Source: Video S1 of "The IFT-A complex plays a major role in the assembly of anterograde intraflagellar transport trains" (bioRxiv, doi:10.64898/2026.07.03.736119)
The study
Intraflagellar transport (IFT) is the movement of large protein particles, called trains, along the flagellum. IFT proteins belong to two complexes, IFT-A and IFT-B. The authors tag IFT proteins in the protist T. brucei, film them live, and use inducible RNAi to test what each complex does.

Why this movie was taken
It is part of the basic description of three IFT-A proteins, before any knockdown. Three panels, one live cell each, labelled left to right IFT140::mNG, IFT122::mNG and mNG::IFT139 (the text says IFT140 was tagged at its N-terminus, so the tag order in the first label is uncertain). Green is mNeonGreen fused to the named protein at its own gene. The cells carry an inducible IFT140 RNAi construct, not switched on here. Spinning-disk microscopy, 27°C; the methods give 30 s sequences at 100 ms exposure per image, but no clock is printed and playback speed is not stated. Scale bar 10 µm.

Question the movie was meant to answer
Where is each of the three tagged proteins in the living cell, and does its signal move?

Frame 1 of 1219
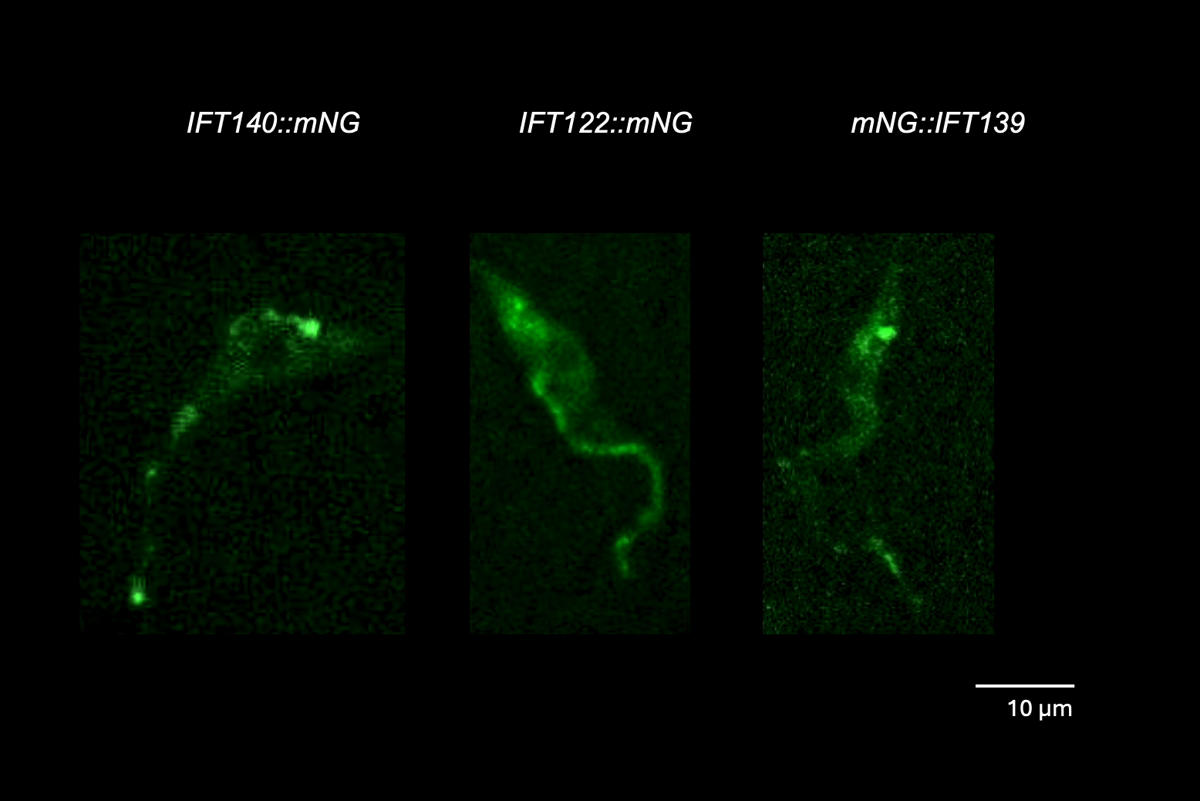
Each cell is a trypanosome whose single flagellum starts at a basal body in the posterior half, runs along the cell body and extends beyond its anterior end. IFT serves this flagellum: in trypanosomes and other organisms, trains assemble at the base, kinesin-2 carries them to the tip, and they are remodelled there for return by IFT dynein. IFT-A is classically tied to the return trip and, in other species, to membrane-protein entry. IFT140 and IFT122 belong to its core, IFT139 to its periphery. With RNAi off, the movie asks whether all three travel as train components.

All three proteins are already in the flagellum, alongside a pool in the cell body. IFT140 is concentrated in a bright posterior focus, probably the flagellar base where trains queue, with separate patches along the flagellum and another focus at its far end, plausibly trains turning around. IFT122 lines the flagellum almost continuously and also fills much of the cytoplasm, perhaps as unassembled protein. IFT139 has a strong basal focus and short distal streaks; the gaps may be stretches without trains or flagellum out of focus. The patches and streaks resemble trains, but one frame cannot show movement or direction.

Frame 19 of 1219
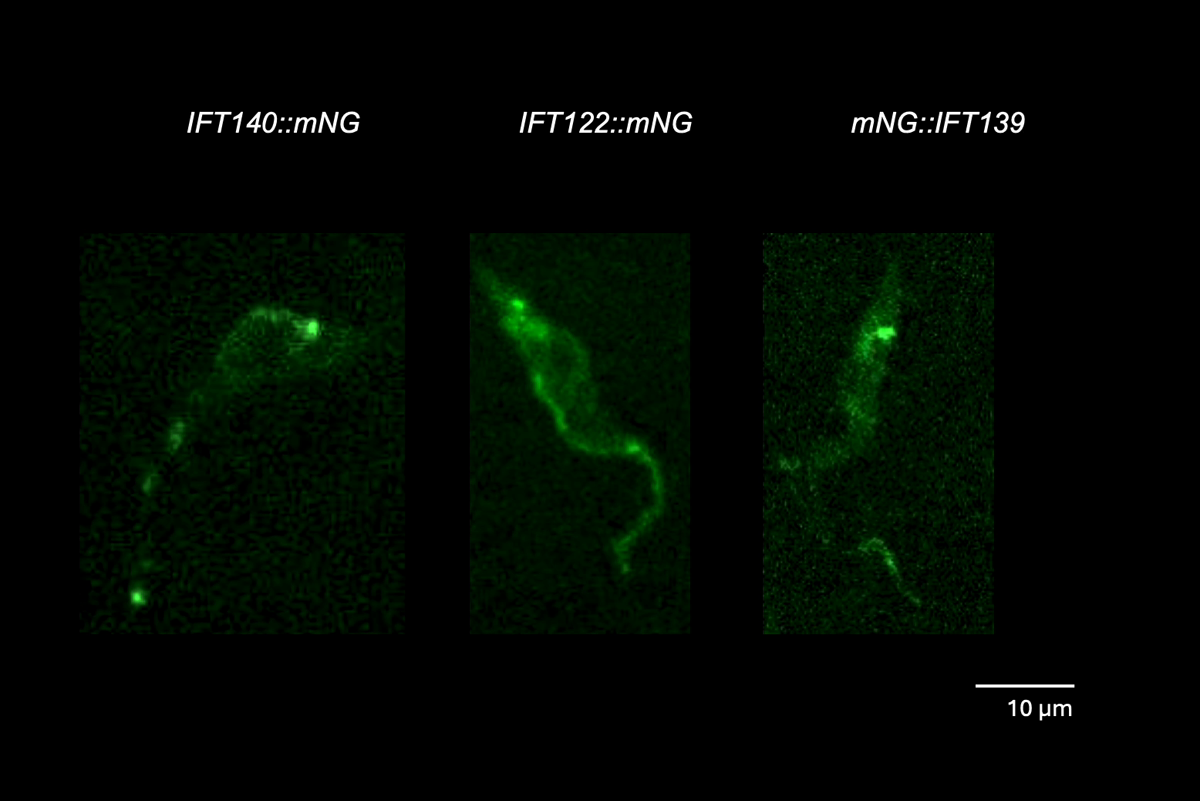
IFT140 is now visibly travelling. Its three patches along the flagellum all shift about 1-2 µm toward the tip, stepwise but in the same direction, while the bright foci at the presumed base and far end stay in place. The cell is therefore not simply drifting, and the best reading is anterograde trains, probably pulled by kinesin-2. It also fits work elsewhere showing that IFT-A rides outward with IFT-B, even though its classical role is in return transport. The stationary end foci are consistent with pools where trains assemble and turn around, but no train is seen reaching the tip or returning yet. Without a clock, speed cannot be given.

IFT139 moves too: a bead just short of the distal streak advances about 2.5 µm until it meets the streak as a hook. The flagellum keeps its shape, so an arriving anterograde train explains this better than bending or focus. IFT122 still lines the flagellum, and a brighter spot at the start of its free bend creeps about 1 µm tipward, perhaps a train, although the continuous signal hides its edges.

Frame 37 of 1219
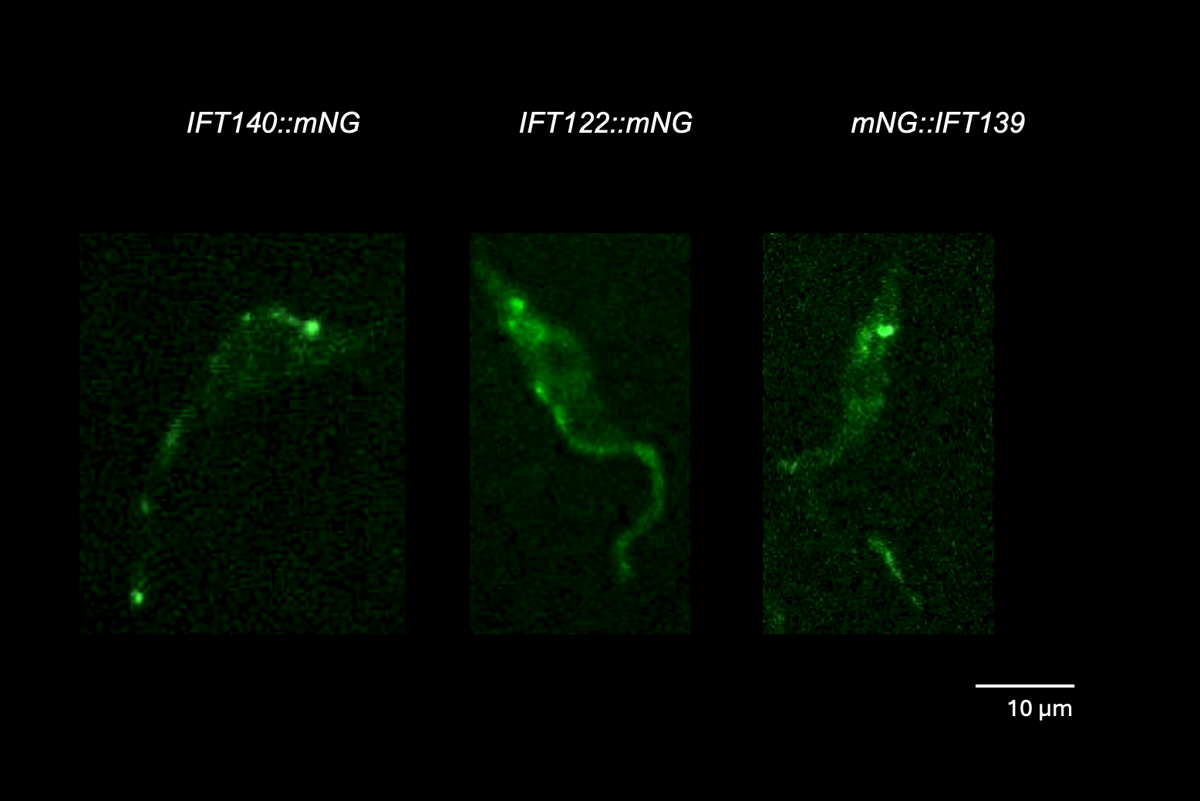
IFT140 keeps travelling toward the tip, and the trains now differ in behaviour. The middle one advances steadily by about 2 µm, while the most distal closes most of its remaining gap to the stationary end focus. That supports the focus being the tip pool where trains arrive and are remodelled, although no merger or return is seen. The most proximal of the three advances less and stretches out, perhaps because it is several trains separating or passing one another. Nearer the base, a small spot ahead of the IFT140-rich stretch draws away from it by about 1.5 µm, probably a train moving off.

IFT122's bright spot slips about 1 µm further around the bend, dimming, which makes anterograde transport more likely there. More beads now stand out along its attached flagellum. IFT139's hook shortens into the distal streak, as expected if the bead that formed it has now arrived, while a fresh spot brightens where the flagellum rounds a sharp bend in the cell body. A second spot beside the basal focus has been there from the start and stays put, so no departure is shown.

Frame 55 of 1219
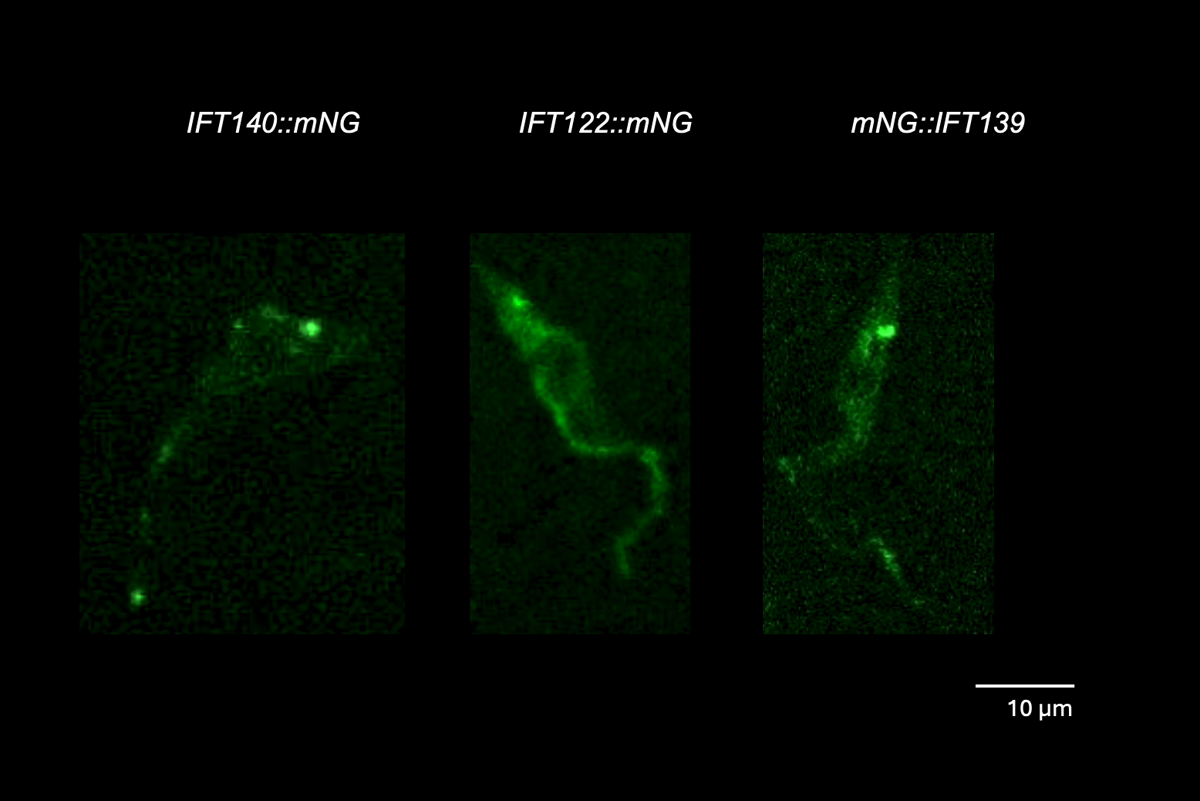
IFT140 keeps streaming outward and now appears to be leaving the basal pool too. The IFT140-rich stretch that touched the posterior focus has a gap behind it, and the small spot ahead has gone about another 1 µm tipward, which supports a newly launched train. Along the flagellum, the stretched patch that had lagged advances about 1.5 µm; the fainter spot beyond it gains about 1 µm while dimming. The tip focus holds its place without clearly brightening, so arrival and return remain unproven.

IFT122's bright spot at the bend slows to about 1 µm or less, so curvature or focus may concentrate signal there. On the attached flagellum, however, one bead advances about 2 µm before blending into the next, the first sign of tipward IFT122 transport beside the cell body.

IFT139's spot at the sharp bend in the cell body begins to turn the corner tipward, by about 1 µm, and faint specks now lead toward the distal streak. The cell body does not end at this corner: it tapers on along the inside of the arc, with the flagellum on its outer edge. One looping flagellum carrying IFT139 trains is therefore more likely, although bending could still contribute.

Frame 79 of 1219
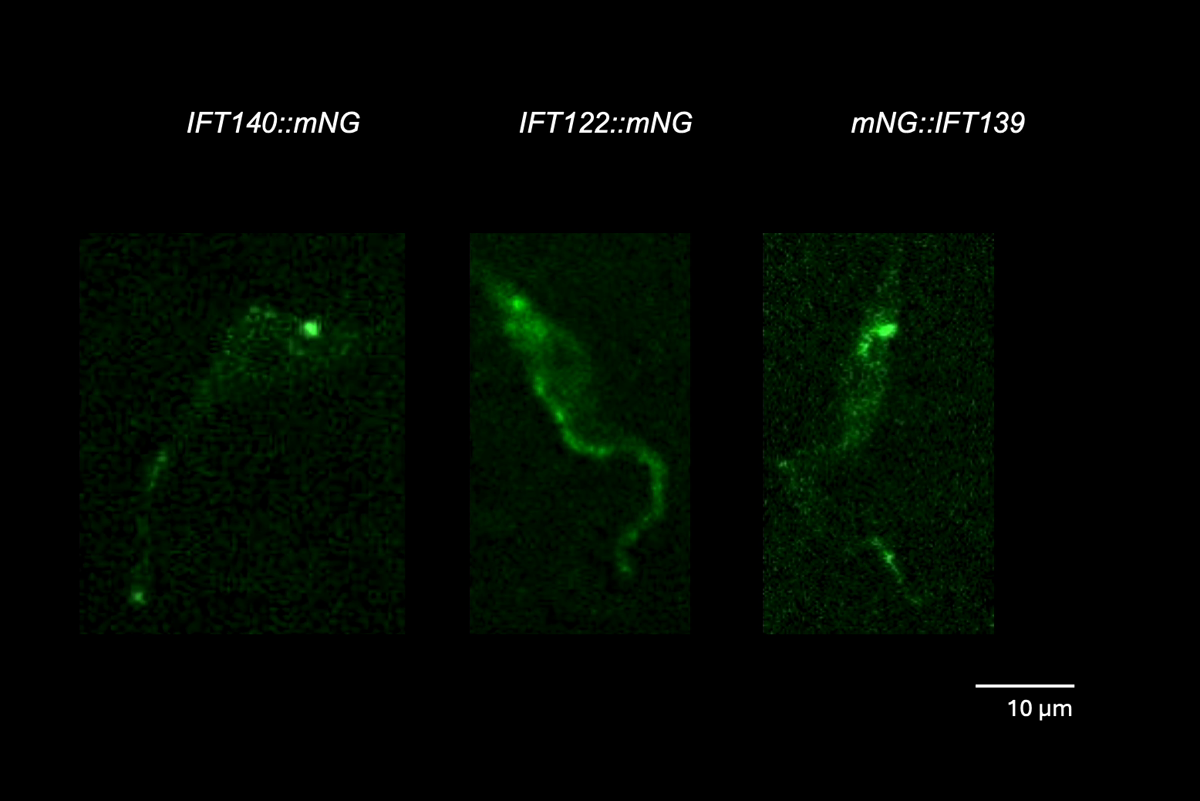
IFT140 continues to leave the base, and its trains blur as they go. The IFT140-rich stretch ahead of the steady basal focus thins and shifts about 1 µm away from it, fitting trains that have departed, while the small spot that had led it moves on about 1.5 µm before fading among the cell-body signal. The large patch on the free flagellum extends its front tipward by 1-2 µm. The fainter spot beyond advances about 1 µm and dims into a streak reaching toward the tip, probably a train spreading out, or several trains of different speed overlapping. The tip focus ends dimmer, but it flickers, so release of returning trains is unproven.

IFT122 again appears as beads along its attached flagellum, as separate trains would. Its bend spot disperses while the bend rounds only slightly, so curvature alone explains it less well.

IFT139's leading bead clears the bend in the cell body and moves about 3 µm down the arc, while a second follows behind it. This is the clearest sign so far that the arc carries tipward trains. IFT139 also strengthens in an arm running anteriorly from its basal focus, perhaps loading, although nothing is seen to leave it.

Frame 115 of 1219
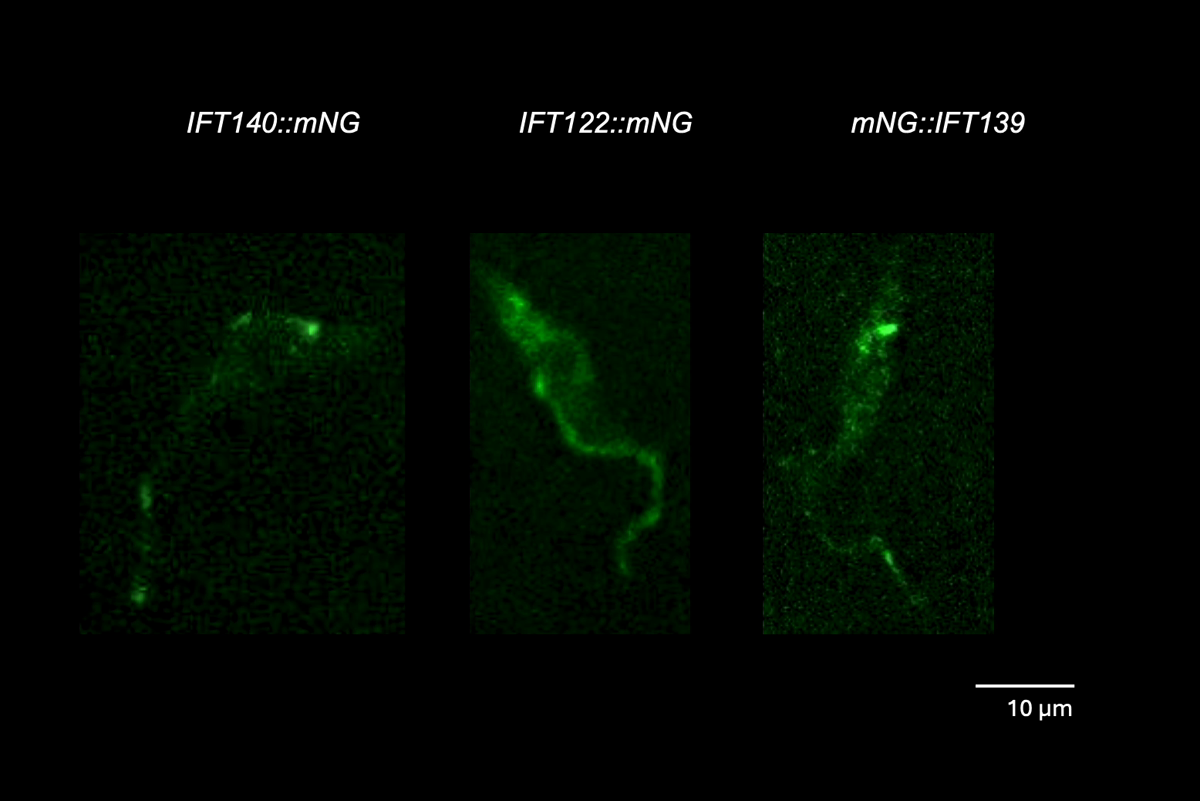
IFT140 trains are still being exported from a basal pool that stays in place. A short arm now reaches anteriorly out of the basal focus while the focus itself looks smaller, as if material is loading onto the flagellum. The IFT140-rich stretch ahead brightens and advances about 2 µm. On the free flagellum the large patch moves roughly 3 µm tipward. The fainter train ahead of it gains about 2 µm and bridges part of the gap to the tip focus, which now appears elongated, so these beads are better read as arriving than as returning.

IFT122 gives its first clear train: a bead leaves the free bend and advances about 3 µm along the distal flagellum, image by image, while the flagellum keeps its curve. Cytoplasmic IFT122 surrounds a darker round region, probably the nucleus.

IFT139 now traces a faint beaded arc from the bend in the cell body into the distal streak. Its leading bead advances about 4 µm along this arc, with others following, making one looping flagellum carrying tipward trains the stronger reading. The streak's hooked end reappears as the arc fills.

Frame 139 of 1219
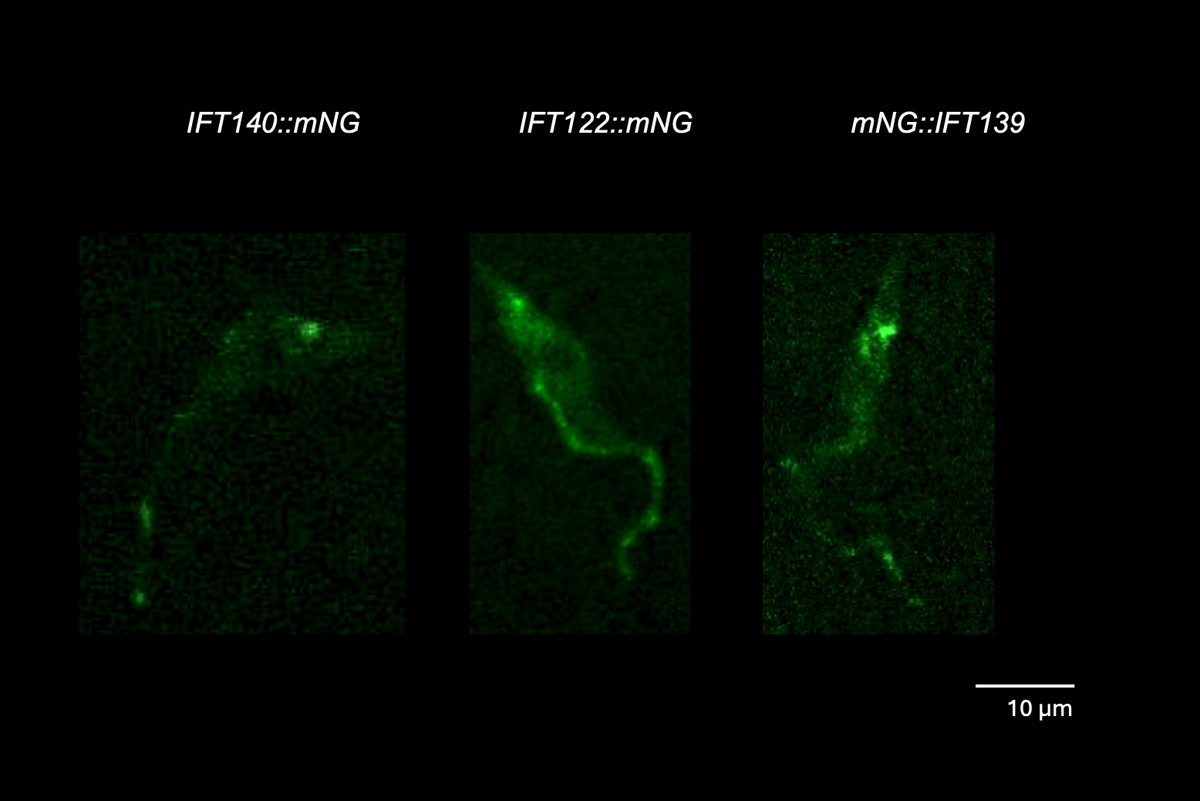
IFT122 transport can now be followed: the bead that left the free bend runs a further 3 µm or so tipward and nears the kink in the distal flagellum. It crosses a stretch whose shape barely changes, so curvature or focus cannot account for it, and kinesin-driven anterograde transport is the best reading. Other IFT122 spots, at the bends and beside the cell body, stay in place and may still reflect shape or focus. Its steady posterior spot probably marks a basal pool.

IFT140 traffic continues outward, but the trains do not keep a fixed shape. The patch that had moved off from the base rounds the curve alongside the cell body, advancing about 2 µm while dimming. The arm at the basal focus flickers and is lost, leaving a rounder focus; a departing batch would look like this, but none is followed out of it. On the free flagellum, the large patch keeps its pace and lies about 2 µm closer to the tip, so its changes of brightness hide one continuing train. The tip focus becomes compact again, but no return is resolved.

IFT139's leading bead advances about 2 µm toward the hook, while new beads gather at the bend in the cell body. The second spot near its base stays put, perhaps a loading zone or an in-focus segment.

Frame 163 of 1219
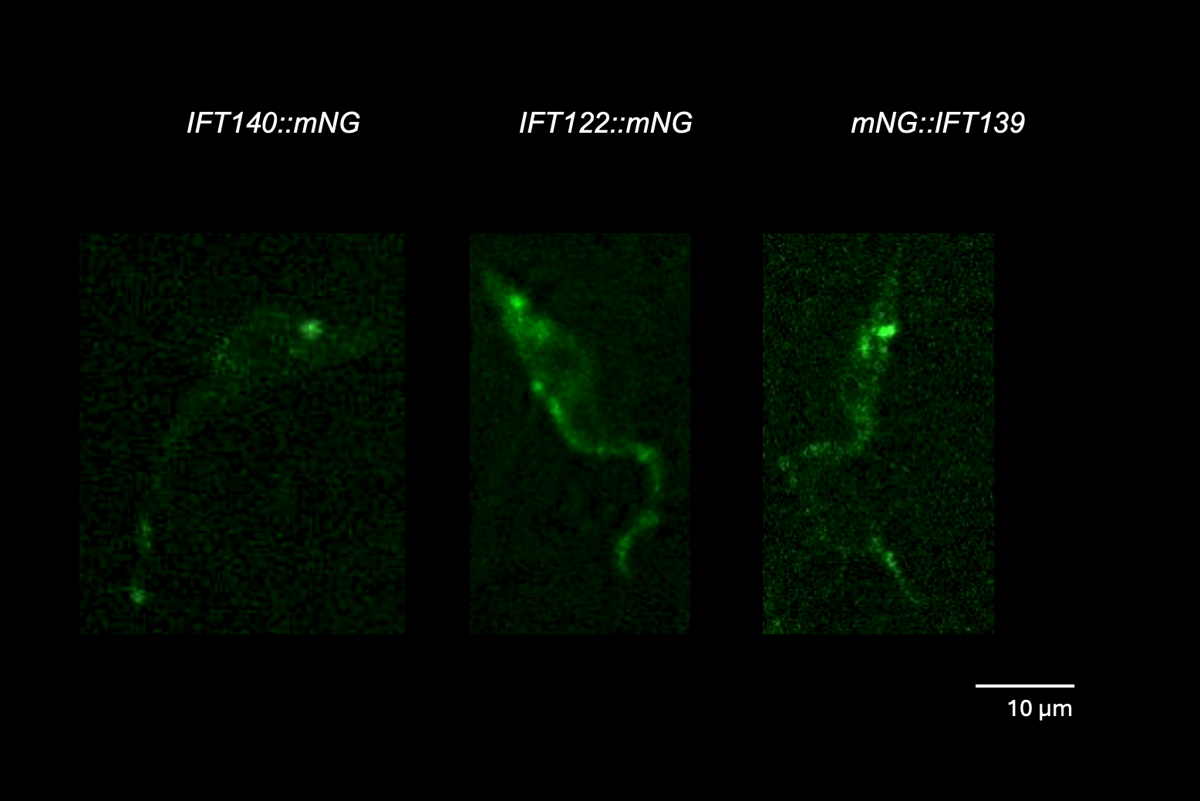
IFT140 trains keep moving outward, but the signal is now spread thinner along the route. On the free flagellum, the compact patch advances about 2 µm tipward and dims, while the tip focus holds its place without a lasting gain; arrival is still not resolved. Alongside the cell body, the departed material slips about 1-2 µm anteriorly and becomes diffuse. A short arm appears anterior to the basal focus and is lost again, as before. Repetition fits successive batches loading from a persistent pool, though flicker could contribute.

IFT139 trains follow one another round the bend in the cell body: its cluster splits, a leading part edges 1-2 µm onto the arc, and a brighter train approaches about 2.5 µm behind along the attached flagellum. The bead ahead of them reaches the hook. The second spot near the base stays put, consistent with a loading zone.

IFT122's distal bead slows as it passes the kink, where it merges with the signal already there. Beside the cell body another bead moves about 2 µm tipward, so trains run along the attached flagellum as well. The spots fixed at the bends wax and wane with the curve, and bending or focus explains those better than trains.

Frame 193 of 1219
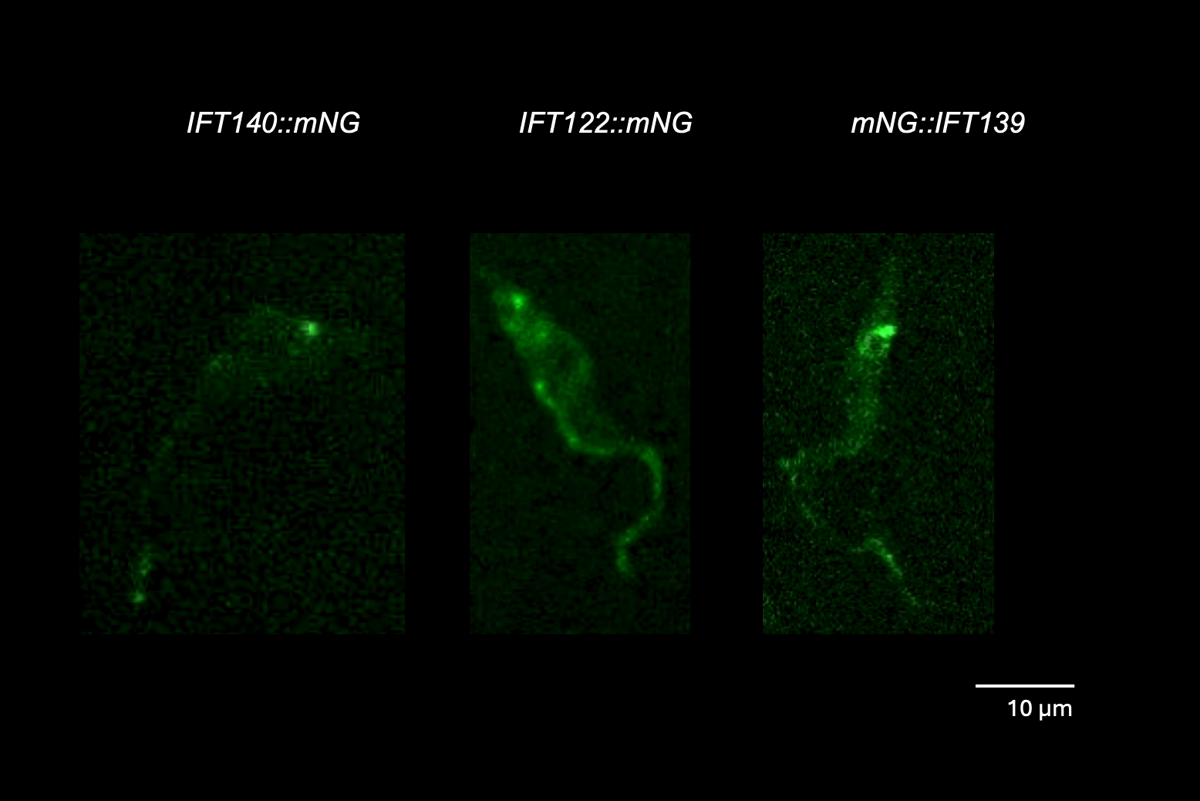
IFT140 now comes close to delivering a train to the tip. The compact patch on the free flagellum advances about 3 µm, roughly halving its gap to the tip focus, with faint signal bridging the two on the way. The tip focus holds its position without brightening, so the train is probably entering the turnaround zone, but merger and return remain unseen. Farther back, the thinned train alongside the cell body still advances about 2 µm, and a fainter one ahead of it gains about 2 µm, so export has not stopped.

IFT139 fills more of its route. Two beads beyond the bend in the cell body move down the arc, the leading one by about 4 µm, and the brighter train behind them slows as it rounds the bend. A beaded strand comes to reach toward the distal streak, whose hooked end also returns. This ordered spread suggests successive anterograde trains, although flagellum coming into focus could add to it. The two spots near the base remain, joined by a variable curved signal, as a loading zone might be.

IFT122's brightest spot beside the cell body stays put, but a bead ahead of it moves about 3 µm tipward. The distal bend spot fades as the kink smooths, favouring shape or focus for that one.

